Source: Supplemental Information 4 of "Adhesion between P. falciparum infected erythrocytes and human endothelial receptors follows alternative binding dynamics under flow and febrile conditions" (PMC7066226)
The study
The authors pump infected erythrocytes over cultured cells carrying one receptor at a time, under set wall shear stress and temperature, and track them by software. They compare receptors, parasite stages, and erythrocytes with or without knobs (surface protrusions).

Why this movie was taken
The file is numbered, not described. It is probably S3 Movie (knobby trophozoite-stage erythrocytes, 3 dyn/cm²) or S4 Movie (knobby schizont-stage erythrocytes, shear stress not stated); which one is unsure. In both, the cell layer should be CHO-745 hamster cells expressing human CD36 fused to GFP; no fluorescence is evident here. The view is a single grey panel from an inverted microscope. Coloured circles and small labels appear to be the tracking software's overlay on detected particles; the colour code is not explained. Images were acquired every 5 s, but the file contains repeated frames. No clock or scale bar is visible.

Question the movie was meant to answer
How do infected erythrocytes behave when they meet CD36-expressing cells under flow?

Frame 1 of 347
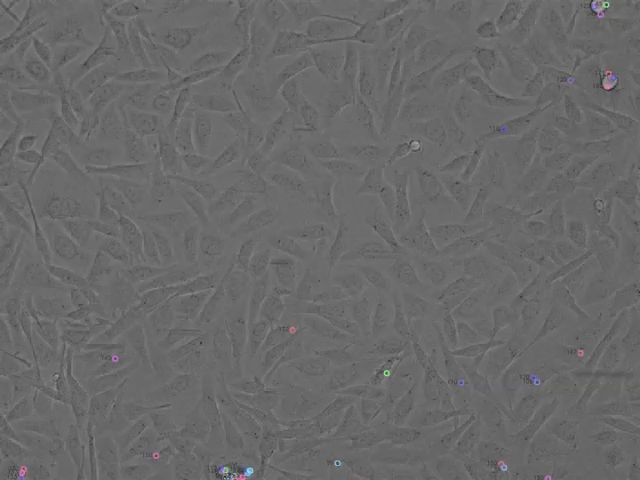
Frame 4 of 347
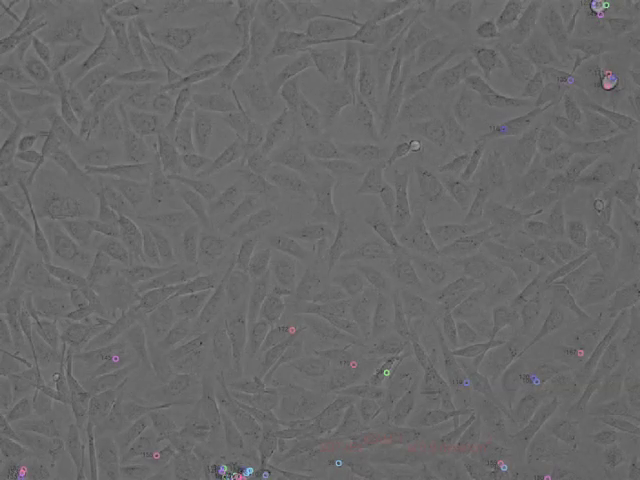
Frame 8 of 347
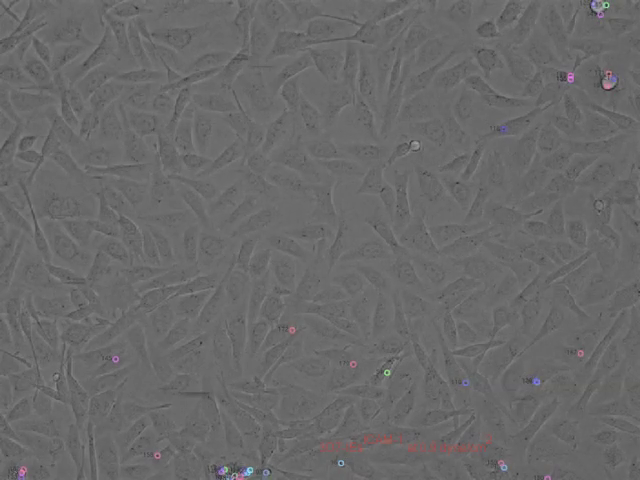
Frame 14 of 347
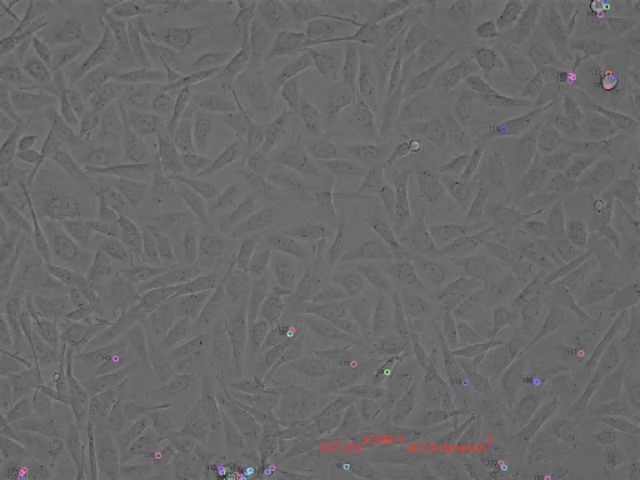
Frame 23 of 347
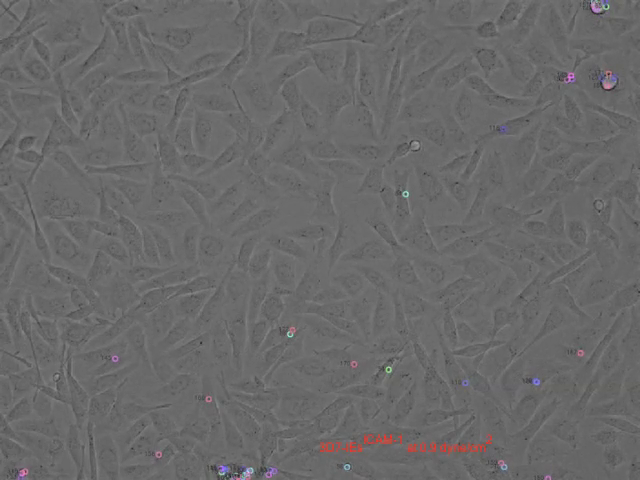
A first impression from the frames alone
Time order needs checking: track numbers start at the end, and bodies are only gained. Seen: small labels on marks in the first images look like high numbers (in the 110s and 170s), and the notes find that low numbers run down the field in the last image. So the tracker seems to have begun on the last displayed image. It either ran backward or the displayed sequence is reversed. Blurred streaks have no clear head or tail, so they do not fix the flow direction. Erythrocyte-sized bodies come into view and none is seen to leave. Inference: played backward, the same data would show progressive release with no capture, and the smooth-patch body would creep before letting go. Every kinetic reading (capture, bond strengthening, final arrest) depends on this arrow.

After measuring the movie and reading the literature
Labels number backwards; the film probably does not
In four of four tracked films the labels count from the last picture towards the first, but the one direct clue to the direction of time, a dying cell in an unlabelled film from the same paper, and the pumping protocol make it likely, though not proven, that the pictures are shown in true order.

First, what could not be tested: there are no raw timestamps, no marked pump direction, no R script and no trackdem paper. The direction of time in this file is therefore inferred, not measured.

The reader noticed that track numbers start at the end of the movie. That is real, in four of four tracked movies. Labels in the first frame are mostly high and those in the last are near 1, and id-ordered colours drift steadily through each film. It is a habit of the pipeline. Whether the software links backwards, or was given reversed images, is unknown.

The film is also not what the background supposed. Its caption names 3D7 parasites on ICAM-1 at 0.9 dyn/cm2, the case the paper calls stationary binding.

Do bodies only accumulate? Four bodies visible without overlay at the end are all absent at the start, and none like them was seen to leave. Three or more further places brighten in contrast but lie under marks. Short-lived marks were not resolved, so release is not excluded. The marks themselves are a poor guide: several sit on small dots in the hamster cells, and their number falls before it rises.

Which way does time run? The best clock is a single cell in Supplemental Information 7, which has no tracks: a flat endothelial cell contracts, blebs and stays round. That is the forward direction for such an event (established knowledge), and dark blobs there rise from 317 to 585. The protocol agrees: cells are pumped in as imaging begins and counted after ten minutes. In three CD36 movies 160 of 160 well-displaced track segments move right, as does the one creeping body here (49 pixels). This makes the films agree with each other but does not by itself set the arrow.

Against my reading: the only strongly displaced track found automatically in this movie went left; two other movies show no clear gain; Supplemental Information 7 starts with many bound bodies; and streak counts follow no trend.

I put about 87 percent on display order being acquisition order, with numbering from the last image. The first reader's either/or was fair, and its alarming branch is unlikely but open. The practical lesson is modest: in these four films, do not read track numbers as order of arrival, and in this one do not count marks as bound cells.

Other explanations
R1. All tracked movies are shown reversed (about 0.08). For: ids begin at the last displayed image; no frame marks pump direction; consistent rightward movement would become consistent leftward movement. Against: needs net release and almost no capture in an infusion assay; the untracked movie with its own clock gains bodies.

R2. Only this file is reversed (about 0.03). Against: same numbering and same creeping direction as three others. For: one automatic leftward track.

R3. Authors fed reversed images to the tracker and restored the order for the film. A sub-case of the main explanation; not separable from backward numbering in the software without the R script.

R4. Ids are assigned by position rather than time (about 0.02). Against: the raster order holds mainly among ids below 38 in the last frame, and hue drifts with time in all four tracked movies.

R5. Gain is a tracker or compression artefact. Against: 4 of 4 unmarked bodies at the end are absent at the start. It may explain part of the contrast gain at marked places.

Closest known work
Nearest opened: PMC7066226, the source. Same: capture and accumulation under flow, stationary binding on ICAM-1. What is left as new: only the remark that labels are numbered from the last image, which is about software, not biology.
PMC7074740 (search-word passages only): cytoadhesion at febrile temperature; the passages contain nothing on trackdem or track direction.
PMC6269544, PMC6538777 (not opened, abstracts): other flow studies, no bearing on numbering.
The trackdem software paper was not found in two searches.

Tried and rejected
Free-cell streaks as a depletion clock: 7.8 per image in f1-24, 0.5-1 in f73-216, 3-5 at the end; not monotonic, probably affected by compression. Automatic linking in the main movie missed the creeper and gave 0 right, 1 left of 69; the creeper was measured from ring brightness. 'Early marks are ghosts of later arrivals in the subtracted background': fits (572,80), perhaps (291,331), but most early marks sit on cell-layer dots. My first count of about ten gained bodies was cut to four clear ones: it had included the creeper's final position (386,472), which is a move, not a gain, and places under labels or at the frame edge. Blob counts in MOESM6 and 7 include cell texture and are relative only.

